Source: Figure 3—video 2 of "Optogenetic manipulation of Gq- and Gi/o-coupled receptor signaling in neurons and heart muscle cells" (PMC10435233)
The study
The authors express light-sensitive animal opsins (bistable rhodopsins) that couple to G proteins in zebrafish neurons or heart muscle cells, and test what light does to those cells.

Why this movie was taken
It tests SpiRh1[S186F], a Gq-coupled jumping spider opsin mutant most sensitive to UV light, in living 3-day-old larvae embedded in agarose. The vsx2:GAL4FF driver expresses the opsin (with TagCFP) and the calcium sensor GCaMP6s (shown in grey, brighter when calcium rises) in hindbrain reticulospinal V2a neurons, which are involved in locomotion. Single panel. Blue squares mark imaging of GCaMP6s with 470–495 nm excitation, the first period being the baseline; a purple circle marks 405 nm light on the hindbrain (1 s). Changing the filter after the 405 nm light takes about 4 s, during which GCaMP6s is not recorded. Camera rate 9 frames per second; printed clock runs from about −10.2 s to 9.9 s. Scale and orientation not given. Control siblings without the opsin are not in this movie.

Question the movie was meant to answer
How does the GCaMP6s signal after 405 nm light compare with baseline, where, and how does it behave over time?

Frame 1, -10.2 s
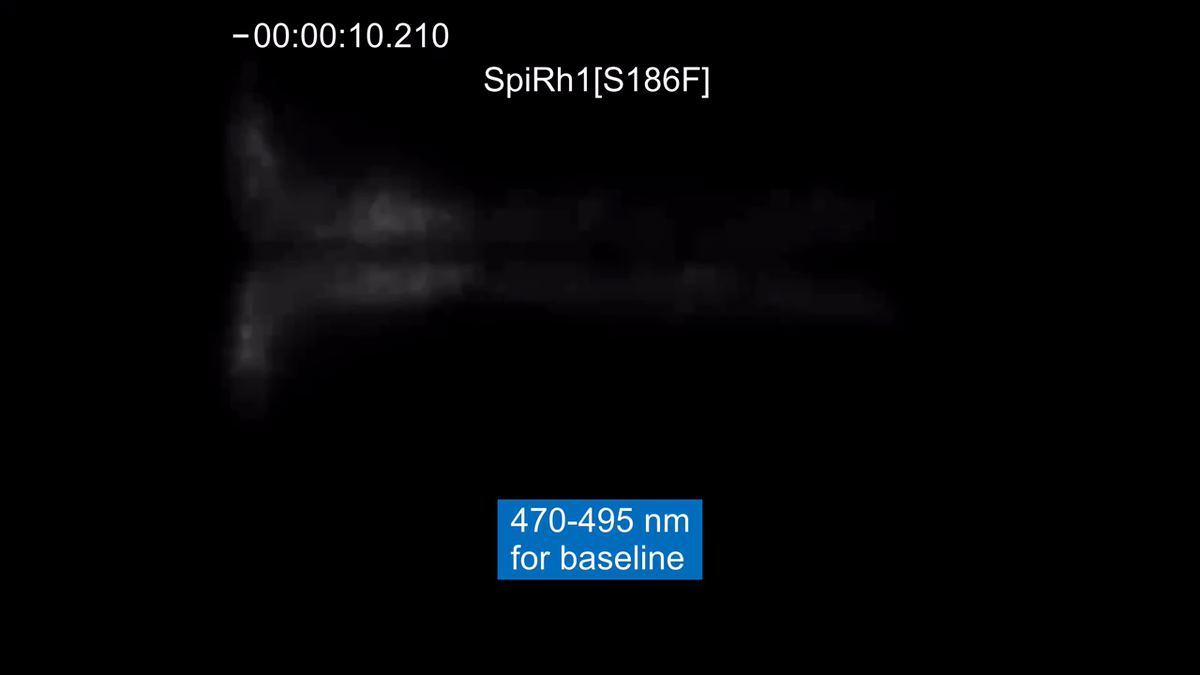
The reticulospinal V2a neurons of this 3-day-old larva are probably near rest, although the low GCaMP6s fluorescence of a single frame cannot by itself show low calcium, because it also depends on sensor expression and on the light reaching the tissue. The neurons appear as two faint columns flanking a darker midline, brightest in a paired cluster that is probably the hindbrain population, with dimmer columns continuing away from it, likely toward the spinal cord. Two lateral arms join the cluster at its other end, which is probably the head end; their identity is not clear from the frame. Individual cells are not resolved, so the signal pools somata and neurites.

In zebrafish, hindbrain V2a neurons are glutamatergic and send descending axons to spinal circuits, where their activity can start swimming. Here they also carry SpiRh1[S186F]. When UV-range light isomerizes its retinal, the opsin should activate Gq, then phospholipase Cβ, producing IP3, which releases calcium from the endoplasmic reticulum, and diacylglycerol; depolarization and calcium entry could add to the rise. In cultured cells this mutant does raise calcium on illumination [PMC6513861].

The experiment asks whether one second of 405 nm light drives that cascade. The 470–495 nm imaging light should activate this mutant only weakly, but a single frame cannot exclude some activation.

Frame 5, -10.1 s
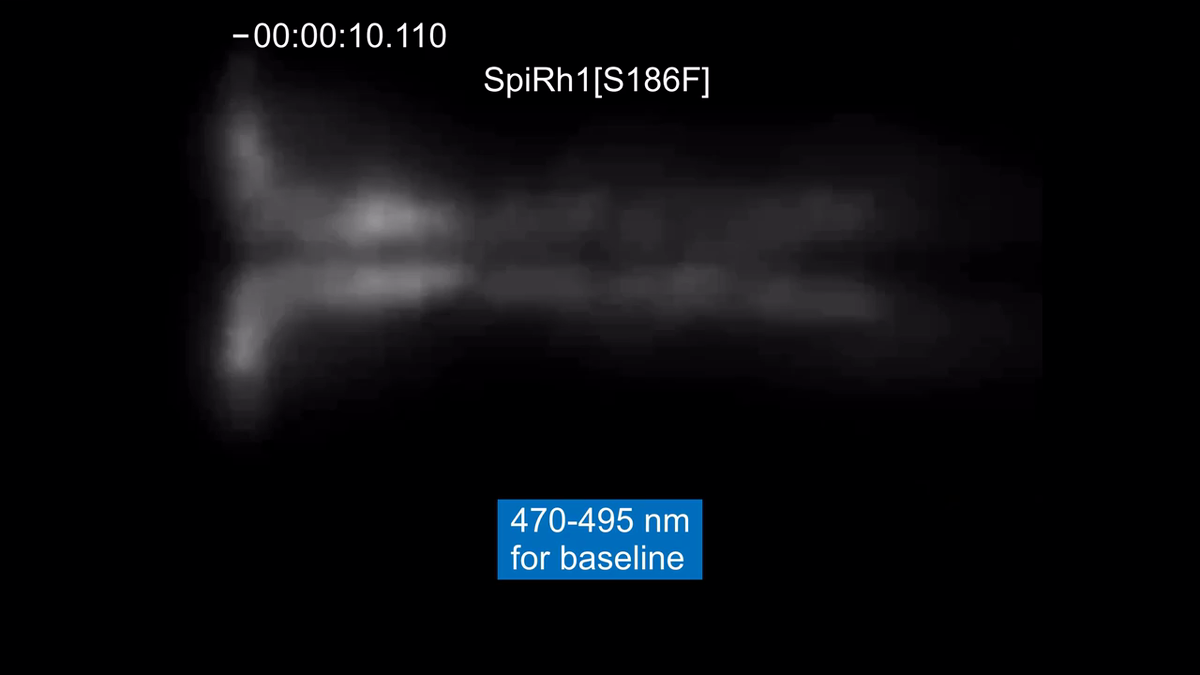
The V2a neurons probably have not changed their calcium here. GCaMP6s fluorescence jumps within about 0.07 s, from one camera frame to the next, in the paired hindbrain cluster, both columns, the lateral arms and the diffuse halo alike, and every region fits the same scaling, as if the first frame had received about half the light. A Gq cascade has to pass through phospholipase Cβ and IP3 before calcium is released, and GCaMP6s itself typically takes a hundred milliseconds or more to brighten, so a biological response this fast and this widespread is unlikely. The simplest explanation is the 470–495 nm excitation reaching full strength after a partly exposed first frame.

The baseline therefore starts from about this frame. The hindbrain cluster is the brightest part of the columns and its two sides are nearly equal, which could reflect more sensor, more cells or higher resting calcium than in the distal columns. Whether the imaging light itself slowly activates the opsin will show as drift over the coming seconds.

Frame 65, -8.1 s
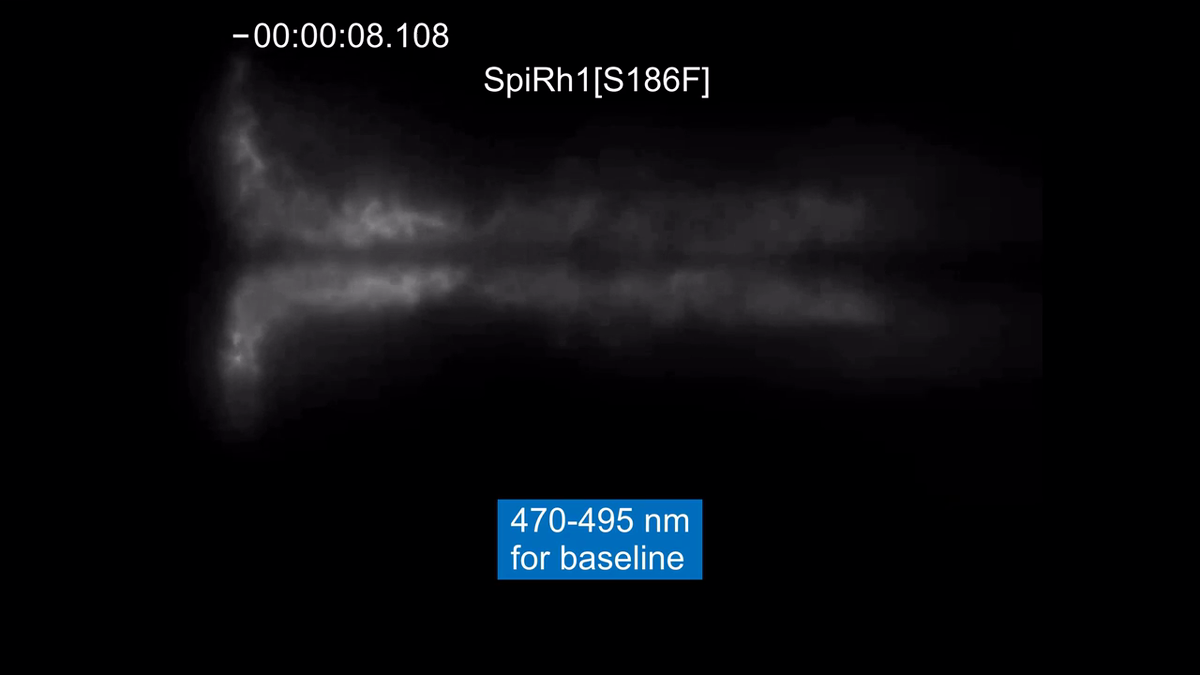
The V2a neurons show no calcium rise during these two seconds of baseline. GCaMP6s fluorescence instead drifts down, by about 10–20% in the hindbrain cluster and lateral arms but only a few per cent in the distal columns, with no cell group brightening and no wave spreading along them.

This argues against a fast, strong response to the 470–495 nm light, but two seconds is short for this cascade. In the study's larva carrying the parent opsin SpiRh1, which this imaging light does activate, GCaMP6s likewise sagged by roughly a tenth and began to climb only about 1.8 s after light onset. Slow or weak activation of SpiRh1[S186F] here could therefore still be missed.

The dimming fits GCaMP6s bleaching or a reversible dark state, though its concentration at the hindbrain end would then need stronger light or more sensor there. Calcium settling after earlier activity or a brief response to light onset is also possible, and fluorescence alone cannot separate these.

The neurons now show irregular bright patches and short, process-like strands, probably clustered somata and neurites. This finer detail reflects the movie's image coding settling rather than a change in the cells.

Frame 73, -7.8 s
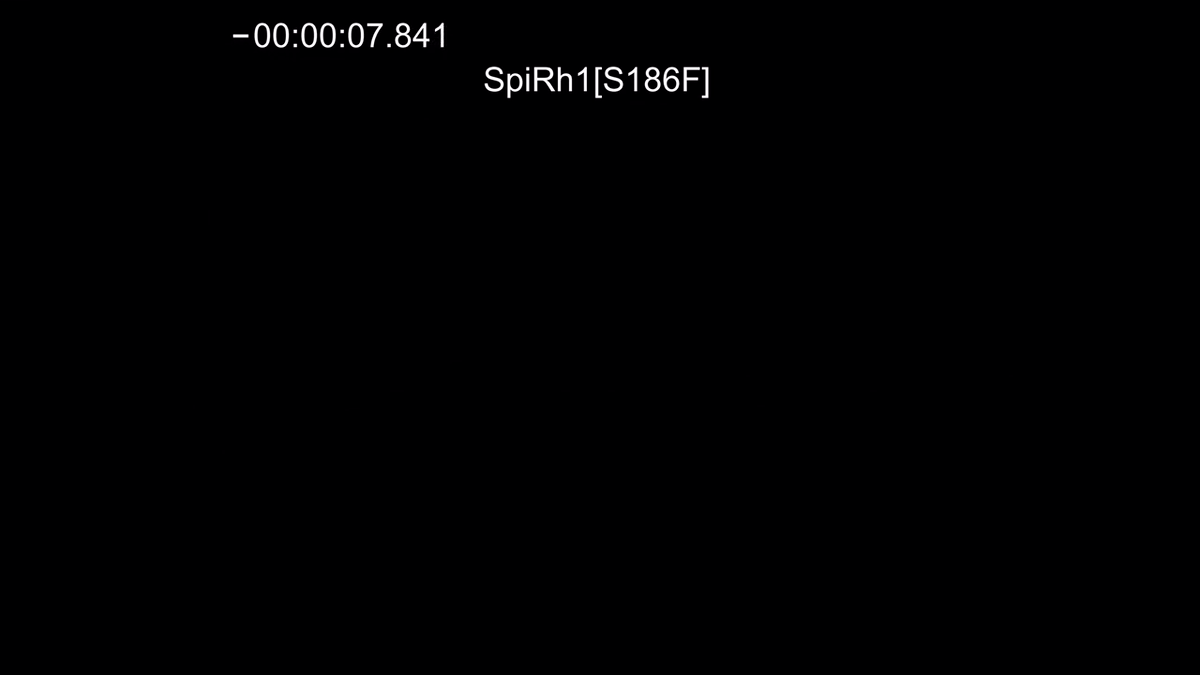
The V2a neurons are now unobserved rather than silent. GCaMP6s fluorescence falls evenly in the hindbrain cluster, columns and lateral arms within about 0.13 s, then disappears completely by the next frame. GCaMP6s typically takes about a second or more to dim after calcium falls, and it keeps some fluorescence even without calcium, so this is best explained by the 470–495 nm excitation being shut off. The dimmer last frame probably caught the light only partly on and should be left out of the baseline, like the first.

The baseline therefore ends with no visible calcium rise. The 405 nm marker has not appeared, so SpiRh1[S186F] is probably still mostly in its inactive dark state. Because these opsins are bistable, their photoproduct is thermally stable, so any small amount made by the imaging light could persist and keep activating Gq in the dark. Calcium in this gap cannot be read.

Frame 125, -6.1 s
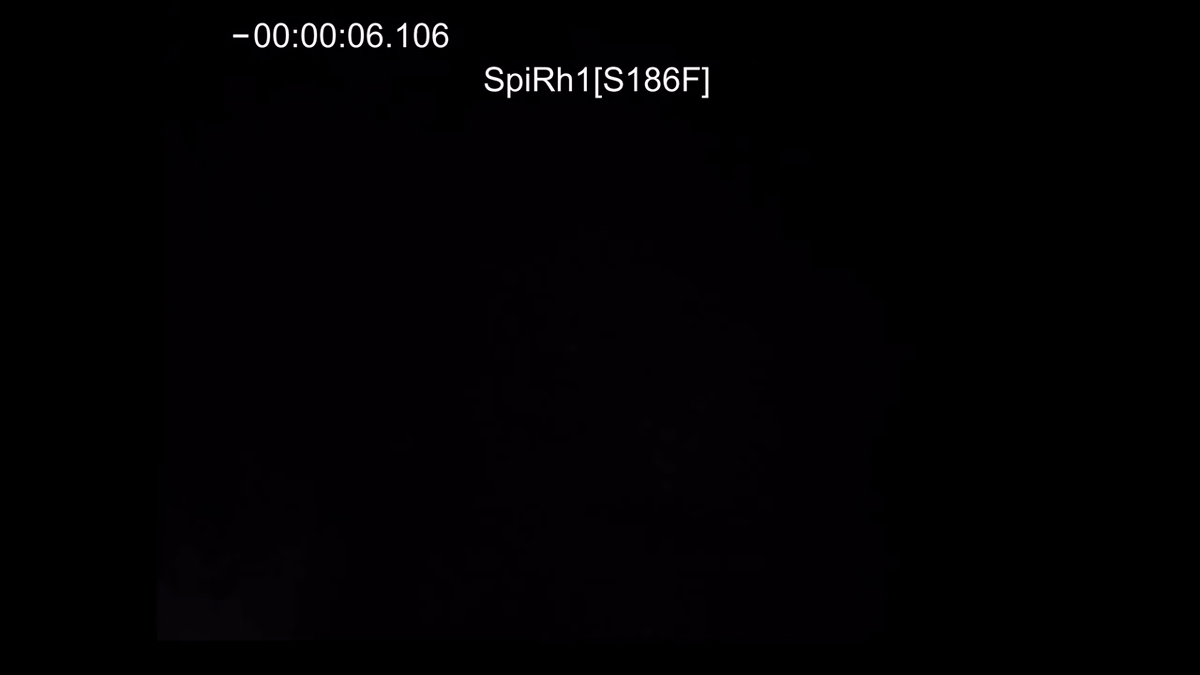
The V2a neurons remain unreadable, and nothing here reports their calcium. A very faint haze spreads across the field from about -7.3 s, stays nearly steady for roughly a second, then fades almost completely by -6.1 s. It does not follow the hindbrain cluster, columns or lateral arms, as GCaMP6s fluorescence would, so it is probably stray light reaching the camera, perhaps while the filter is being changed, and not a calcium transient.

The 405 nm marker is still absent, so this interval should not be counted as opsin stimulation, although the light's source and wavelength cannot be identified from the frames. SpiRh1[S186F] is probably still mostly inactive, with Gq signalling near its resting level. The dark interval also probably gives GCaMP6s time to recover from any reversible dark state, so some brightening when imaging resumes need not mean that calcium has risen.

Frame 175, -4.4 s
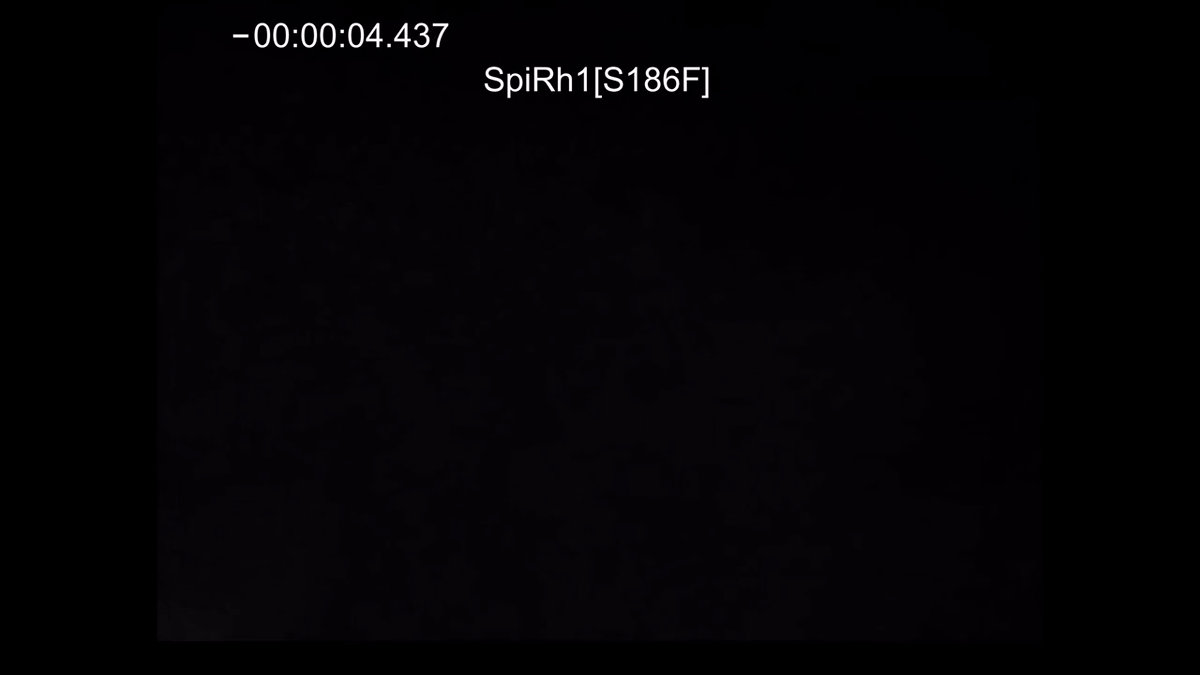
The V2a neurons stay unreadable through this interval, so calcium and any spontaneous locomotor drive go unreported. A barely detectable haze returns by about -5.8 s and then holds steady, but it shows none of the hindbrain cluster, columns or lateral arms and is hardly above image noise. It is therefore not a GCaMP6s response, and the earlier fade at -6.1 s should carry no biological weight.

No 405 nm marker has appeared, so the frames give no sign that SpiRh1[S186F] has been deliberately activated. About 3.4 s have now passed since the baseline ended. That is probably long enough for a GCaMP6s signal from a brief spontaneous event to rise and largely decay unseen, so the baseline describes the neurons several seconds ago rather than just before stimulation. A single trial cannot rule out such a change, which is one reason opsin-free siblings and repeated trials matter.

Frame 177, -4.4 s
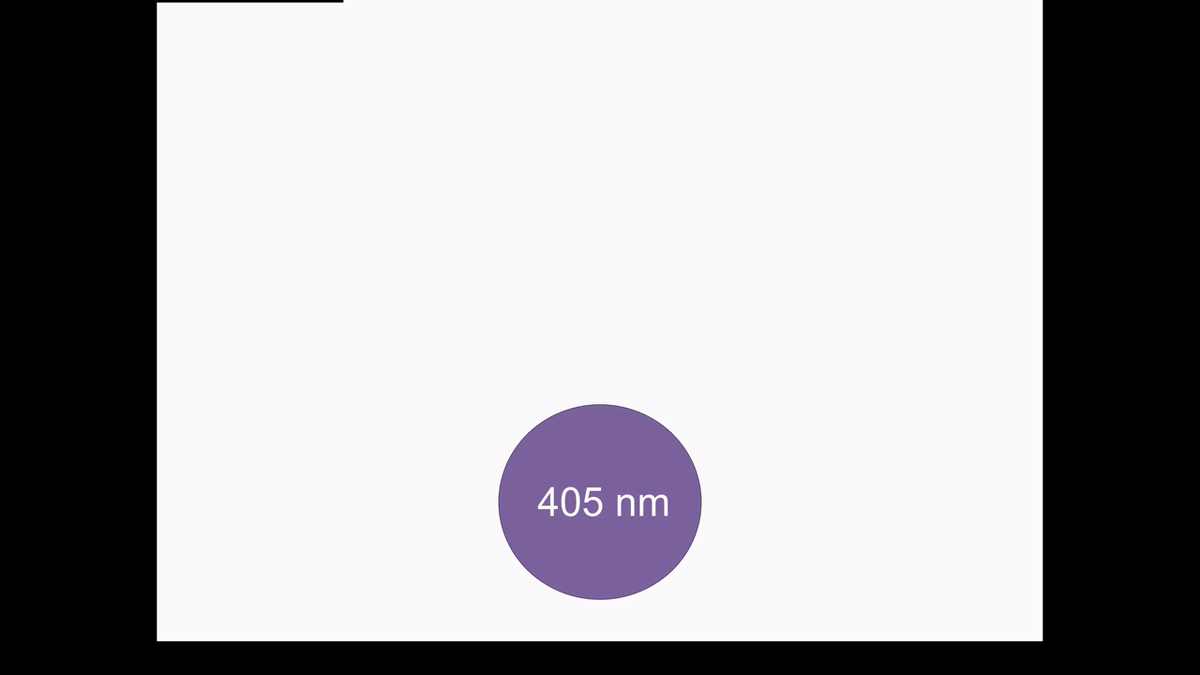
SpiRh1[S186F] in the hindbrain V2a neurons is probably being activated now: the 405 nm marker appears for the first time, from one frame to the next. Retinal should isomerize within picoseconds, and Gq and phospholipase Cβ typically follow over tens to hundreds of milliseconds, so IP3 and calcium could start rising during this 1 s stimulus. None of that is visible. The field turns uniformly white, hiding the hindbrain cluster and columns, which fits a camera swamped by stimulus light or an inserted blank rather than GCaMP6s brightening.

The active photoproduct should remain after the light ends, so signalling could continue through the roughly 4 s filter change, and imaging would resume partway into any response. As other work suggests this mutant's photoproduct absorbs visible light, the 470–495 nm light may partly reverse it, qualifying my earlier point about persistence. Light at 405 nm could also alter GCaMP6s itself or excite the larva's own photoreceptors, which opsin-free siblings would reveal.

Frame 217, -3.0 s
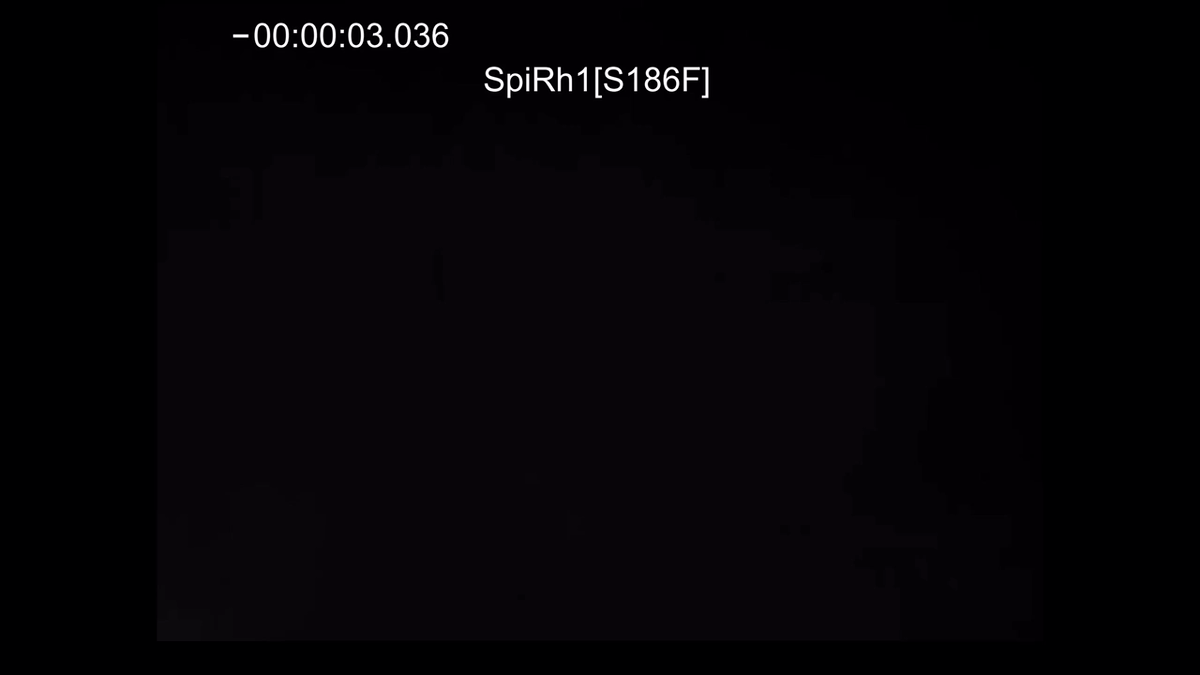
The V2a neurons are now unreadable after the 405 nm stimulus, and any Gq response is probably developing unseen. The marker and the saturated field last together for about 1.3 s, slightly longer than the stated 1 s, and both are gone by -3.0 s, leaving a haze that does not follow the hindbrain cluster or columns. The saturated field therefore belonged to the stimulus period and was not GCaMP6s brightening. The dark image likewise says nothing about calcium having fallen, because the sensor is not being excited.

If SpiRh1[S186F] was activated, its stable photoproduct could keep turning over Gq and phospholipase Cβ. That photoproduct absorbs maximally near 540 nm and is returned to the inactive state by green light [PMC6513861], so little visible light reaching the larva would favour persistence, although a dark camera image does not prove darkness at the larva. Calcium may already be rising through IP3-driven release or, if the neurons depolarize, through voltage-gated channels. Phosphorylation of the opsin and arrestin binding could meanwhile be limiting the response. The onset and possibly the peak will be lost in this gap, so the first fully illuminated frames can show only elevation relative to baseline and what follows.

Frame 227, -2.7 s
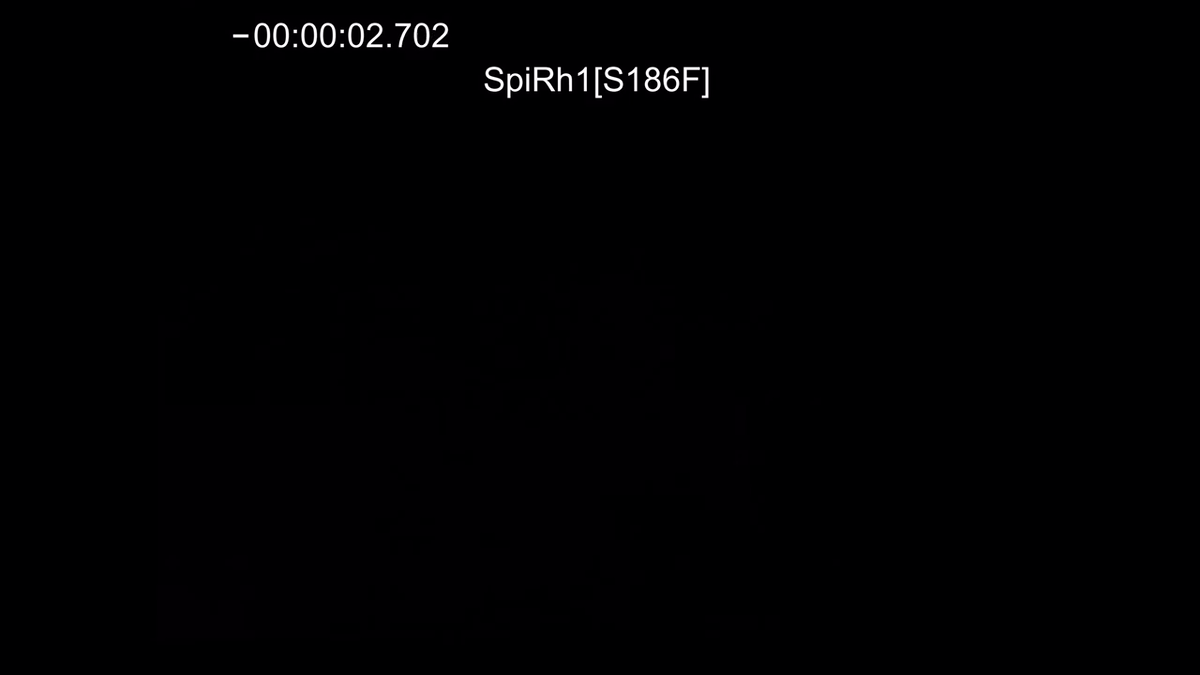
The V2a neurons remain unreadable, and no change in their calcium can be inferred over this third of a second. The faint haze holds until about -2.8 s and drops to near black by -2.7 s, too abruptly and with too little resemblance to the hindbrain cluster or columns to be GCaMP6s dimming as calcium is cleared. It is more likely stray light being cut off, perhaps as the filter is changed.

The 405 nm marker appeared about 1.7 s ago and disappeared about 0.3–0.4 s ago, so Gq-driven IP3 production is probably well under way and calcium may be elevated. SERCA and plasma-membrane pumps would be working against that rise, so its size when imaging resumes will depend on how long the opsin keeps signalling. In the study's tail recording of another SpiRh1[S186F] larva, tail movements began only about 2.5 s after the 405 nm light came on and lasted about a second; if this larva behaves similarly, its first motor burst will fall inside the dark gap.

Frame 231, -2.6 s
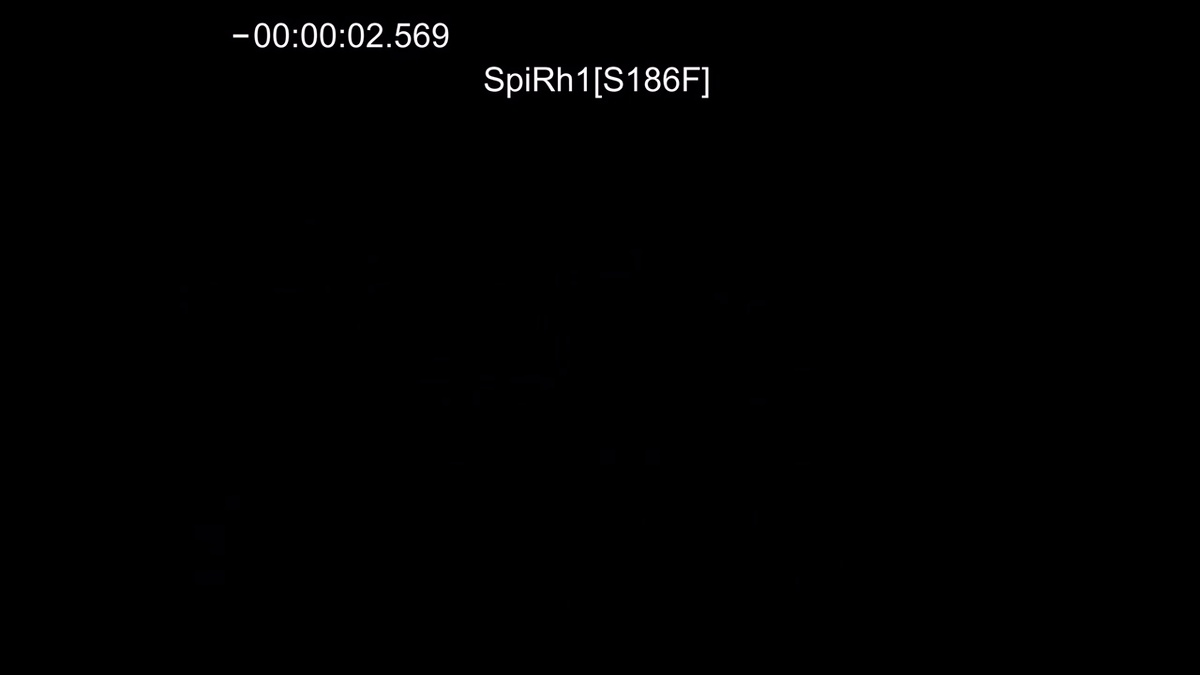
The V2a neurons did not visibly change over this 0.13 s and remain unreadable: neither the hindbrain cluster nor the columns can be made out, so the frames carry no information about their calcium. The faint haze stays off, and the small remaining difference is no larger than image noise.

At the stated 9 frames per second, this interval spans only about one camera exposure. It is also short compared with the time over which a Gq response or GCaMP6s decay usually unfolds. If SpiRh1[S186F] was activated, IP3 signalling and calcium release are probably continuing much as they were a moment ago, but that remains a guess until 470–495 nm excitation returns.

